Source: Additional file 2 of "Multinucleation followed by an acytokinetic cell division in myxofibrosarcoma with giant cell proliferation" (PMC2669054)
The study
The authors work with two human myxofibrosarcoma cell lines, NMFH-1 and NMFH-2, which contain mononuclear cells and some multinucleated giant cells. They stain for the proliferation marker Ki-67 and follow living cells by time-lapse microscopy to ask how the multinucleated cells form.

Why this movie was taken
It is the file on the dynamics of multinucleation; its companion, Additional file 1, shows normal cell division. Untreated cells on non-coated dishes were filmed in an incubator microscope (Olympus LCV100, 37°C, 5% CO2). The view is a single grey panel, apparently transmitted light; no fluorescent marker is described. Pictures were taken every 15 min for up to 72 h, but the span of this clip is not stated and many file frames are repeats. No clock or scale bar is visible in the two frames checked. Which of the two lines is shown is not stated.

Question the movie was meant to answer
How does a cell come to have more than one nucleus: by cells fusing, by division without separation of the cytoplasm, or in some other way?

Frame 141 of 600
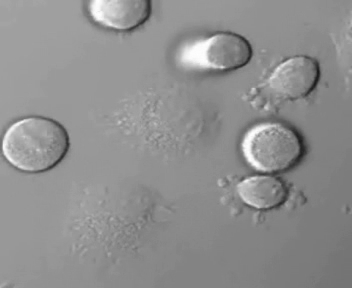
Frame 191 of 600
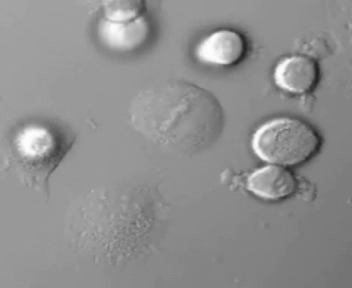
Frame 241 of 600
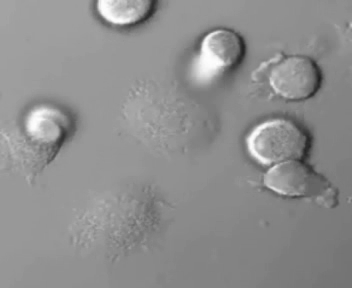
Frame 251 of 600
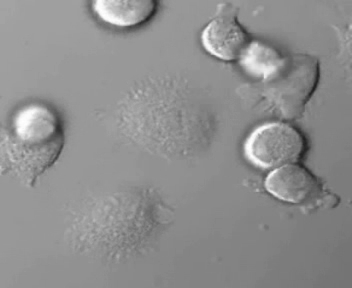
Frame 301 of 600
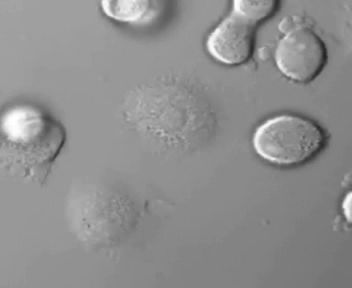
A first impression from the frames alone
A cell with a metaphase-like bar splits into two bodies and is a single granular sheet again within a few pictures. Seen: the cell is granular with a loose margin at 190. It is a smooth disc with an irregular central bar at 191, two bodies at 207, one oval at 224 and one broad granular sheet at 241 that stays single. Known: furrow regression or an uncut bridge that reopens gives a binucleate cell. Inference: this is the most direct event in the clip for the question of how a cell comes to have two nuclei. It is rejoining of sisters, not fusion of strangers. The join itself falls between pictures.

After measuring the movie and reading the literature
A dividing tumour cell stops and rejoins itself
One tumour cell begins to split into two halves but in the next picture, 15 minutes later, is one body again; it is the very cell the authors chose to show how such cells come to have two nuclei.

What cannot be tested comes first. There is no DNA or membrane stain, I could not count nuclei in the later sheet (one clear central area at most), and the rejoining falls between two pictures. The claim rests on one cell.

That cell's event is real, and it is the paper's own example. Each recorded picture is held for about eight frames, 15 min apart. The central flat cell is granular at 183-190, a disc with a chromosome-like bar at 191-199, two bodies at 200-207, one compact oval at 208-215, then one spreading sheet.

The serious rival is a lost daughter. The oval covers only 2842 px against 6138 px for the two bodies, close to a single daughter, and loose cells at the top edge do move out of view in a picture or two. Against this, the bright bodies at 195 and 212 occupy the same six sites, although the same test does find the ball that accompanies the left-hand cell after it rounds at 145. The oval has the darkest edge of the series, away from any neighbour's halo, as a taller body would. And 75 min after the two-body picture the sheet has regained 99% of the pre-mitotic area, 5698 against 5756 px. In the companion movie's one normal division, measured the same way at the same delay, each daughter had only 46-47% of its mother's area. All outlines are by hand; automatic ones failed.

So the best account is a division whose furrow went back before the halves were cut apart, about 92% likely. Full separation followed by fusion of sisters stays open at this spacing. Nothing here tests the cause. A lower-left cell goes from plate to one body without a two-body picture; it may be a failure before furrowing, but it is not a repeat.

The source paper reports it directly: Results and Figure 5 e-i show the same cell in the same pictures with two nuclei marked, and the text counts 83 and 16 multinucleations in the two lines. The nearest other paper I opened films furrow regression in Hodgkin lines. Nothing is left as new in the reported event.

One loose end: the painted nuclear pair in Figure 5 g lies across, not along, the division axis of 5 f, and seems to turn further in h and i. In one cell with hand-made marks this may be swirling or inexact marking, and it counts slightly against the authors' reading too. The finding is sound, ordinary and already published here, so it scores low.

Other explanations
(1) One daughter detached and left, the oval being the other: about 6%. For: 46% footprint at 212; loose cells at the top edge move out within one or two pictures; text says mitotic cells almost float. Against: the lower-right body was flat and at least 100 px from the edges it could leave by; no bright body gained; the left cell, after rounding at 145, is accompanied by a ball that the same brightness test detects in every picture 170-245 (that it is a daughter is my reading); area regained is twice that of a normal daughter. (2) Full separation, then fusion of sisters: about 2%, open at 15 min spacing without a membrane label. (3) Fusion with another cell: below 1%; neighbours are all accounted for. (4) Splice or compression artefact: below 1%; picture changes are regular and Figure 5 gives the same series.

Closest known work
PMC2669054 (opened, read in full): the same cell and interpretation; nothing left as new for the reported event. Nearest other: PMC4416800 (opened at passages): Hodgkin lines, DIC every 0.5-2.5 min, furrow goes in then regresses to binucleate cells; same process, finer timing, other tumour. PMC5355243 (opened at passages): bronchial and mesothelial cells with asbestos, bridge regression makes binucleate cells; induced. PMC5432067 (opened at passages): cites re-fusion of tethered sister Hodgkin cells. PMC6702736 (opened at passages): furrow regression in some re-attached fibroblasts. PMC3870723 (original re-fusion paper): could not be opened.

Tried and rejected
Automatic footprints leaked or filled the window; hand outlines used. Counting nuclei later in the sheet: not possible; only one clear central area is visible, which does not support two nuclei by itself. Lost daughter: tested by bright-body list and neighbours, none gained. Dark edge due to neighbour's halo: excluded by position. Calling the lower-left cell a repeat: dropped, no two-body picture.

